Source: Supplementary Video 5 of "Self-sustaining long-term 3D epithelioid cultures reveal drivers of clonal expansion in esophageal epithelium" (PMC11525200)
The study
The authors grow sheets of primary mouse esophageal epithelium, called epithelioids, on permeable membrane inserts. They characterise the layered structure and cell behaviour of these sheets, and use them to study competition between cells.

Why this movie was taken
It is part of the basic description of cell behaviour in untreated, confluent cultures. The cells come from Rosa26-M2rtTA/TetO-H2BGFP mice; 5 days of doxycycline switched on H2BGFP, a histone fusion that labels nuclei. Each frame is a projection of a 32-plane confocal stack, taken every 25 min for about 40 h (clock in the frames, hh:mm). Colour does not show different markers: it is a rainbow depth scale for position in z, with blue lowest (basal layer), green in between (suprabasal layers) and red at the top of the culture. A small yellow square lies on a central nucleus in the first and last frames; the paper does not explain it, but it probably marks a followed cell. Single panel. Scale bar 20 µm.

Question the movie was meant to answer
What happens to the position and fate of individual cells in the layered culture over about 40 h?

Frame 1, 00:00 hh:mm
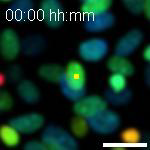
This is a living stratified epithelium in which progenitors in the basal layer, on the insert membrane, divide and some of their daughters commit to differentiation. In mouse esophagus, committed cells stop dividing, leave the basal layer, rise through the suprabasal layers and are shed, so upkeep depends on division balancing loss. The experiment asks whether individual cells in a confluent culture make this journey, and how quickly. H2BGFP marks chromatin, so it reveals nuclear depth, mitosis and condensation, but not cell borders or differentiation proteins.

At the start the culture is already layered. Broad oval nuclei about 12 µm long lie in or near the basal layer, and suprabasal nuclei partly overlap several of them. The marked nucleus is one of these: it is elongated, already suprabasal, and sits over a basal neighbour, so its cell has probably already left the basal layer. Only a couple of nuclei lie near the top; they are small, as is one bright, rounded suprabasal nucleus, which could reflect chromatin compaction in late differentiation or a dying cell. Reporter brightness varies between cells, probably through uneven induction or dilution by division. No clear mitotic figure is visible, and a single frame cannot show which cells are moving upward.

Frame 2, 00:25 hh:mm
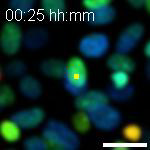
Over these 25 minutes the epithelium keeps its layered arrangement, and no cell visibly divides or changes layer. Basal and suprabasal nuclei move together by about 2 µm while largely keeping their neighbours, so this is sheet or stage drift rather than migration of single cells. Many nuclei in both layers also read slightly deeper, which most likely reflects a focus shift; only depth changes relative to neighbours will count as evidence of stratification.

The marked suprabasal nucleus still sits over the same basal neighbour. The bright, compact suprabasal nucleus stays small without fragmenting, so it gives no sign of rapid apoptotic breakup, though slow differentiation and early death both remain possible. The uppermost nucleus at the field edge has almost disappeared, against the general drift. Its cell may have moved sideways over the layers below, as loosely held superficial cells can, but shedding cannot be distinguished from leaving the field.

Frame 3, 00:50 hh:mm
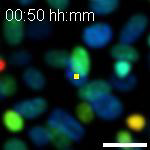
Each layer of the epithelium holds its arrangement over these 25 minutes. No cell visibly divides or rises relative to its neighbours, as expected if stratification takes hours. Nuclei from the basal layer to the top all shift together by about 5 µm. This almost certainly reflects movement of the sample, since active migration would be unlikely to carry every layer equally.

That shift corrects two earlier readings. The uppermost nucleus at the field edge is clearly visible again, so its cell was not shed and had probably only slipped out of view. The marker square stays fixed while the tissue moves beneath it, and now lies near the end of the suprabasal nucleus, where the basal neighbour is exposed. The followed cell could therefore be either of these two, and its starting layer remains open.

The compact suprabasal nucleus stays bright, smooth and unfragmented at a similar depth, further weakening the case for rapid apoptosis but not excluding slow death.

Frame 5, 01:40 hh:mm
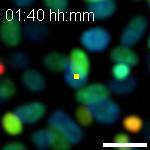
Over these 50 minutes the cells stay in their layers: none visibly divides, is shed or moves relative to its neighbours. Nuclei from basal to upper layers all appear higher at first and then partly settle back, while drifting sideways together by about 1 to 2 µm. A reversible shift shared by every layer points to focus and sample movement, not to differentiating cells rising. The basal nuclei under the marked suprabasal nucleus and under the compact nucleus both remain beneath them, so neither basal cell has begun a detectable ascent.

The large basal nuclei keep smooth outlines and a patchy interior, with darker areas that may be nucleoli, as expected of interphase cells. The compact nucleus looks slightly rounder but is still bright and intact nearly two hours into the movie. That makes rapid apoptotic fragmentation unlikely, and a persistently condensed state, perhaps linked to differentiation, more plausible. The marker still straddles two nuclei, so the followed cell remains uncertain.

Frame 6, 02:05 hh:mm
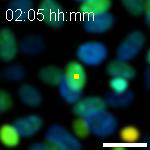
The layers again move as one, and no cell visibly divides, is shed or changes layer relative to its neighbours. Nuclei from basal to upper levels shift sideways together by about 6 µm and nearly all read deeper, so the whole sample has moved and refocused. The bright suprabasal nucleus at the top margin entered with this drift, while the uppermost nucleus at the side was probably carried out of view, not shed.

The highest nucleus still in view travels about 1 µm less than those below. Superficial cells may slide slightly over the layers beneath, but one interval cannot separate this from tilt or distortion.

The suprabasal nucleus near the marker remains smooth, elongated and above its basal neighbour. The fixed square again lies within it, modestly favouring it as the followed cell. The compact nucleus looks slightly less round but stays a single bright body, so it still shows no apoptotic fragmentation.

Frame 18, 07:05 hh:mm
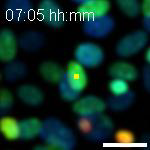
The upper epithelium shows its first change beyond shared drift. One upper suprabasal cell beside a large basal nucleus changes most: its nucleus dims over about three hours, reads as near the top by 06:15, and is about a quarter smaller and more compact by 07:05. This is probably late differentiation, with the cell flattening and condensing its chromatin before shedding. Death, or a superficial cell sliding over a fading nucleus, is also possible.

Lower down, no cell has clearly begun to rise. The lower-left nucleus reads higher only as much as the bright compact nucleus does, so focus accounts for it. The rounded nucleus next to the marked cell gains little beyond that and fluctuates, and a basal nucleus near the upper edge reads deeper only in single frames before returning. None of these is a lasting change of layer.

No cell visibly divides. The compact nucleus stays intact at seven hours, further weakening the case for apoptosis. The marked suprabasal nucleus holds its layer, tilting only slightly, and the square stays within it, making it the likelier followed cell.

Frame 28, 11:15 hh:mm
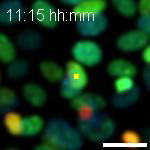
The clearest individual movement is at the top of the epithelium: a superficial cell slides sideways over the layers below. Its small nucleus travels about 5 to 6 µm, mostly in the first 50 minutes, onto the elongated suprabasal nucleus beside the marked cell, which itself moves much less. It stays compact and is neither fragmented nor shed, which fits a late differentiated cell with weakened attachments, though passive displacement by neighbours is possible.

The apparent rises lower down need caution. Depth readings fluctuate across layers, then basal and suprabasal nuclei jump upward together by 11:15, largely a focus shift. The rounded nucleus next to the marked cell shows no lasting rise before this jump. The lower-left nucleus now nears the top level, slightly further than the shared jump carries the bright compact nucleus, a possible real ascent needing confirmation.

The compact nucleus becomes angular, perhaps squeezed by neighbours, but remains intact. The marked nucleus broadens slightly, still over its basal neighbour. No division is visible.

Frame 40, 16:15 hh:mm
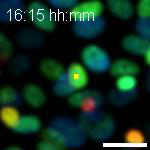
Cells in the lower layers are now rearranging, but none clearly climbs. The rounded nucleus beside the marked cell shifts about 4 to 5 µm sideways and becomes oval, and from 12:55 its far end stays deeper than its near end even as overall depth fluctuates. This nucleus is probably tilting as its cell fits between neighbours. The basal nucleus under the marked cell slides about 3 µm outward and is more exposed, while the marked nucleus stays suprabasal and its outline shrinks by about a sixth.

The lower-left nucleus stays above its neighbour. The jump at 11:15 was mostly focus, but once that is allowed for, this nucleus ends slightly higher relative to the bright compact one, too little yet to confirm ascent. The compact nucleus regains a smooth outline and enlarges slightly, which suggests released squeezing and argues against progressive death-related condensation.

Near the top, the small superficial nucleus creeps another 4 µm. Another appears at the left edge around 14:35 and is gone by 16:15; shedding and sideways exit look alike here. No division is visible.

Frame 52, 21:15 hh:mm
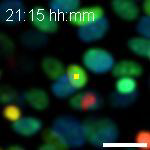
Late differentiation is probably advancing in the lower-left suprabasal cell. Its nucleus becomes rounder and about a third smaller in outline, and slides about 3 µm off the lower neighbour it had overlapped. It also reads slightly higher relative to the bright compact nucleus, which holds its depth, so a slow ascent is becoming more likely, although compaction and sideways displacement are clearer; early death could also condense chromatin.

Superficial cells remain the most mobile. The upper nucleus near the lower-right edge moves about 4 to 5 µm outward and ends slightly higher while deeper nuclei hold their depth, although its reading fluctuates. The small superficial nucleus near the marked cell becomes angular, perhaps from squeezing or late nuclear breakdown. Another compact nucleus appears near the top at 20:25 only and is gone by 20:50, suggesting a loose or already shed cell passing over, though its origin is unseen.

Below, the rounded nucleus beside the marked cell rotates and its depth tilt lessens, consistent with repacking rather than ascent. The marked nucleus stays suprabasal above its basal neighbour, but it shrinks a little further and begins to read slightly higher. The bright compact nucleus stays intact. No division is visible.

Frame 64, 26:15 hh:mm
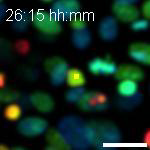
Basal progenitors now divide in a burst, supplying the cell production missing so far. The basal cell near the upper edge separates into two thin chromatin plates by 22:30, whose nuclei re-expand at basal depth. The basal cell under the marked one condenses by 25:00 and splits by 25:25 into two plates about 14 µm apart. At the right edge a basal cell shows a condensed bar at 25:50 and paired plates at 26:15, late anaphase or telophase. The rounded nucleus beside the marked cell has by then condensed into a metaphase-like bar, so it belongs to a cycling cell rather than one leaving the basal layer. Two more divisions are probable: a chromatin plate appears at the upper-left margin at 25:00, its sister out of view, and a weakly labelled basal nucleus condenses at 25:25 and gives way to two faint nuclei by 25:50.

Meanwhile the marked nucleus loses over a quarter of its outline, becomes angular and reads steadily higher, as does the lower-left one, against a steady suprabasal neighbour. The marked nucleus was already higher before the cell beneath it divided, so uncovering alone does not explain it, and differentiation-linked ascent is likely. The small superficial nucleus separates into two lobes, through deformation or late breakdown. What set off the divisions remains open.

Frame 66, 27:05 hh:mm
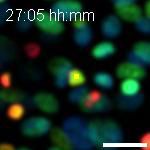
The progenitor beside the marked cell completes chromosome segregation. Its metaphase-like bar at 26:15 gives way within 25 minutes to two chromatin plates about 14 µm apart, lying on either side of the former bar. By 27:05 the plates are broader and dimmer while their spacing barely changes, so anaphase movement is over and chromatin is decondensing as nuclei reform. Cytokinesis is probably under way, but H2BGFP cannot show the cleavage furrow. Separation is mainly within the sheet; one daughter reads slightly deeper, too little to predict its fate.

The right-edge pair also decondenses into two basal nuclei, confirming the telophase reading. Together these divisions show basal cell production.

The marked nucleus remains compact and suprabasal without a clear further rise. The lower-left nucleus reads higher, but so do several neighbours, so focus may contribute. Superficial nuclei slide a few micrometres, and the two-lobed one persists without further breakup.

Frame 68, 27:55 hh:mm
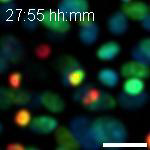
The new daughters beside the marked cell are rebuilding interphase nuclei. Both broaden and dim as chromatin decondenses, and the one nearer the marked cell's level rounds up most. Their centres close from about 14 to 12 µm, consistent with relaxation after anaphase, when spindle forces end. One daughter still reads deeper, but neither has clearly left its layer.

Above them, differentiated cells slide over the lower layers. Against a shared drift of about 2 µm, the marked nucleus and the two-lobed one stay nearly in place, so they shift roughly 2 to 3 µm relative to the cells below, and the marked nucleus now covers more of a basal daughter from the earlier division. Upper nuclei on the far side move about 4.5 µm, roughly twice the drift and in its direction, while the lower-left one also heads partly another way. These differing paths suggest loosened attachments or local pushing rather than simple tilt. The view stays centred on the marked nucleus, so part of the drift may be that cell's own motion; the relative sliding stands either way.

The marked nucleus elongates and tilts without lasting ascent: its rise at 27:30 was shared by all layers and reversed, so it was focus. The two-lobed nucleus persists, and no shedding is visible.

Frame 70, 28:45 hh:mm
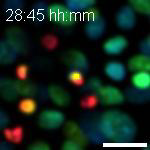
The marked cell's nucleus now reads higher in the culture, though whether the cell is rising or its nucleus is turning is not settled. One side reads intermediate by 28:20 and near the top by 28:45, while the basal cells and the bright compact suprabasal nucleus hold their depth, so focus drift is unlikely. The other side stays lower, so the nucleus is tilted, and the higher reading must persist to count as ascent. The nucleus has also shrunk by about a quarter in these 50 minutes, to roughly 7 µm long, as expected of a cell late in differentiation.

The cell is also sliding: deeper layers drift together by about 4 µm, but its nucleus barely moves in the field, uncovering the basal daughter it overlapped. The two-lobed superficial nucleus shifts about 6 µm relative to those layers and uncovers nuclei below without breaking up further. Another lobed upper nucleus, more fully in view at the lower left, also takes its own path, consistent with loosened attachments.

The recent daughters beside the marked cell stay about 12 µm apart at similar depths, so neither has visibly begun stratifying. No shedding is visible.

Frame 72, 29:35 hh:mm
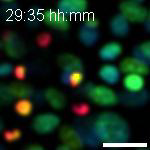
Differentiated cells keep sliding over the layers below, but the marked cell shows no further ascent. The near-top side of its nucleus has become smaller, and the nucleus as a whole reads lower at 29:35 than at 29:10 while several basal nuclei read slightly higher. Shared focus drift does not explain that mismatch; a nucleus tilting and turning back would. The cell remains in the upper layers, but much of the recent rise may have been tilt.

Lower nuclei drift about 3 to 4 µm together and the marked one less, uncovering a deep, probably basal nucleus beside it. The two-lobed nucleus moves about 2 to 3 µm relative to them, in its own direction, and stays intact. The lobed nucleus at the lower left changes from V-shaped to elongated, with one lobe reading deeper, probably as it turns or deforms.

The recent daughters close from about 12 to 10 µm apart. The deeper one now reads nearly level with its sister, which suggests they are settling, not separating in fate. No new division or shedding is visible.

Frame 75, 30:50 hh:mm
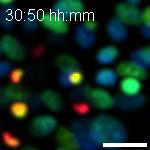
Differentiated cells near the top remain loosely coupled to the layers below, while the basal layer settles after its burst of division. Against a shared drift of about 2 µm, the two-lobed superficial nucleus barely moves in the field, a relative slide of about 2.5 to 3 µm, without breaking up. The lobed lower-left nucleus straightens and turns, and a superficial nucleus at the upper left slides about 3 µm beyond the drift, elongates and dims. Its brightness partly recovers midway, so the dimming could reflect turning, late chromatin loss or movement out of the imaged volume; shedding is not shown.

The recent daughters drift together, still about 10 µm apart. Both read deeper at 30:50, but so do other basal nuclei, so this is mainly focus, not a fate change.

The marked nucleus again lags the deeper layers. Its near-top side is gone by 30:25, and by 30:50 it is small, round and back near its 27:55 level relative to the bright compact nucleus. The high reading therefore lasted only about an hour and a half and was probably mostly tilt. The cell remains upper suprabasal and compact. No new division is visible.

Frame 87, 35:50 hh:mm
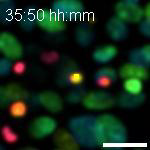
Superficial cells keep moving over a much steadier epithelium. The small superficial nucleus near the marked cell hardly moves until 31:40, travels about 9 µm between 32:30 and 33:20, then slows and stops by 35:00. It crosses the elongated suprabasal nucleus and settles above one of the recent daughters, still visible beneath it. It rounds up but stays whole, so this looks like a loosely attached differentiated cell, carried or pushed, rather than one breaking up. Over the same hours the superficial nucleus on the far left also moves about 9 µm, in a partly similar direction, then turns back after 35:00, so a shared push across the upper layers is possible. The upper-left superficial nucleus slides about 6 µm and brightens, making the chromatin loss suggested earlier unlikely.

Nearly every layer reads higher, so focus drift probably explains much of the apparent ascent. The daughters remain about 10 µm apart, with no clear sign of stratifying. The marked nucleus stays small and round and rises no more than the bright compact nucleus, so its cell holds an upper suprabasal position. The compact nucleus shrinks and becomes angular, from renewed squeezing or condensation. A suprabasal nucleus beside the marked cell dims to about half, for reasons unclear. No division or shedding is visible.

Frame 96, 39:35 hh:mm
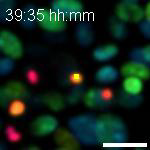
The epithelium may now be losing a cell at its surface, while the marked cell nears the top. About 15 µm from the marked cell, a faint superficial nucleus fades almost in place until 38:20 and is gone by 39:35. Basal nuclei read deeper meanwhile, so a focus shift should have kept the top in view. Late chromatin breakdown is plausible, but shedding or rising out of the imaged volume would look similar. The suprabasal nucleus beside the marked cell also keeps fading until little is left.

The marked nucleus reads progressively higher, most clearly from 39:10, against that shift, which is better evidence of real ascent than the brief high reading around 28:45. It is small and compact, consistent with late differentiation.

The small superficial nucleus slides about 6 µm off the recent daughter and back over the elongated suprabasal nucleus. The left-side superficial nucleus travels about 8 µm toward the marked cell by 38:45. In the last 25 minutes both shift about 2 to 2.5 µm in roughly the same direction, suggesting a common push or pull. The uncovered daughter stays deep near its sister, so neither has visibly stratified 13 hours after division. The bright compact nucleus rounds up and re-expands, making its earlier shrinkage look like reversible squeezing. No division is visible.

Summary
This stratified epithelium renews itself by balancing basal divisions against differentiation and loss; H2BGFP shows only the nuclei. For the first few hours the layers mostly moved together, with sample and focus drift. From about 07:05 superficial nuclei slid over deeper ones, and they remained the most mobile. Four clear divisions, and probably two more, fell between 22:30 and 26:40 in basal or low-lying cells, including the neighbour of the marked cell. Its daughters rebuilt interphase nuclei and stayed low and close together to 39:35.

The marked suprabasal cell shrank its nucleus from about 12 to 13 µm long to under 6 µm, mostly between 16:00 and 31:00. It read slowly higher up to about 26:00, near the top for about an hour and a half around 28:45 with its nucleus tilted, then lower again, and near the top once more from 39:10. The lower-left cell's nucleus also rose and compacted, mainly from 13:00 to 26:00. The bright compact suprabasal nucleus nearly held its layer, changing size and shape reversibly. One faint superficial nucleus vanished by 39:35, possibly shed. From 02:05 the view follows the marked nucleus, so some of the drift described is its own movement. Relative sliding still holds.

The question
Partly. Individual cells take different courses. The marked cell begins suprabasal over a basal neighbour (00:00, 02:05), is smaller and slightly higher at 21:15, and is compact and near the top at 39:35. That indicates late differentiation and gradual ascent, with a transient high reading around 28:45 that was probably mostly tilt. The lower-left cell follows a similar path, while the bright compact nucleus stays suprabasal. Low-lying cells divide from 22:30 to 26:40, so production is seen. The movie shows neither a complete journey from basal layer to surface nor a proven shedding event, and nuclear depth alone does not establish differentiation.

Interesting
All visible divisions fell within about four hours of a 40-hour movie, around when the marked and lower-left nuclei compacted and rose. Locally coordinated stratification and division have been proposed for mouse epidermis and esophagus (PMC7080751), so differentiation could trigger nearby division. However, in Supplementary Videos 3 and 4, which show other fields on the same clock, every division I could find also falls between about 23:20 and 28:20. A culture-wide cause, such as a shared stimulus before filming, therefore looks more likely than a local one. Its nature is unknown. A cell-cycle reporter in larger fields, with and without a medium change, plus ablation of single suprabasal cells, would separate the two.

Superficial nuclei, including the marked and two-lobed ones, shifted relative to deeper cells while partly keeping pace with each other (27:30–30:50). Upper cells may be coupled to one another but weakly attached below. The relative movement is fairly certain, its cause is not. Membrane and desmosome labels, with fixed reference beads, could separate active sliding from pulling or flow.

The marked nucleus shrank over many hours, whereas in cultured rat keratinocytes nuclei can lose most of their volume within 40 minutes before nuclear destruction (PMC8184862). The bright compact nucleus, by contrast, stayed suprabasal for 40 hours. It may be a paused keratinocyte, or another cell type: in mouse esophagus the rare cells that retain bright H2BGFP are leukocytes (PMC7080751). Its persistence is clear, its identity unknown. Longer tracking followed by staining for differentiation and immune-cell markers would help.

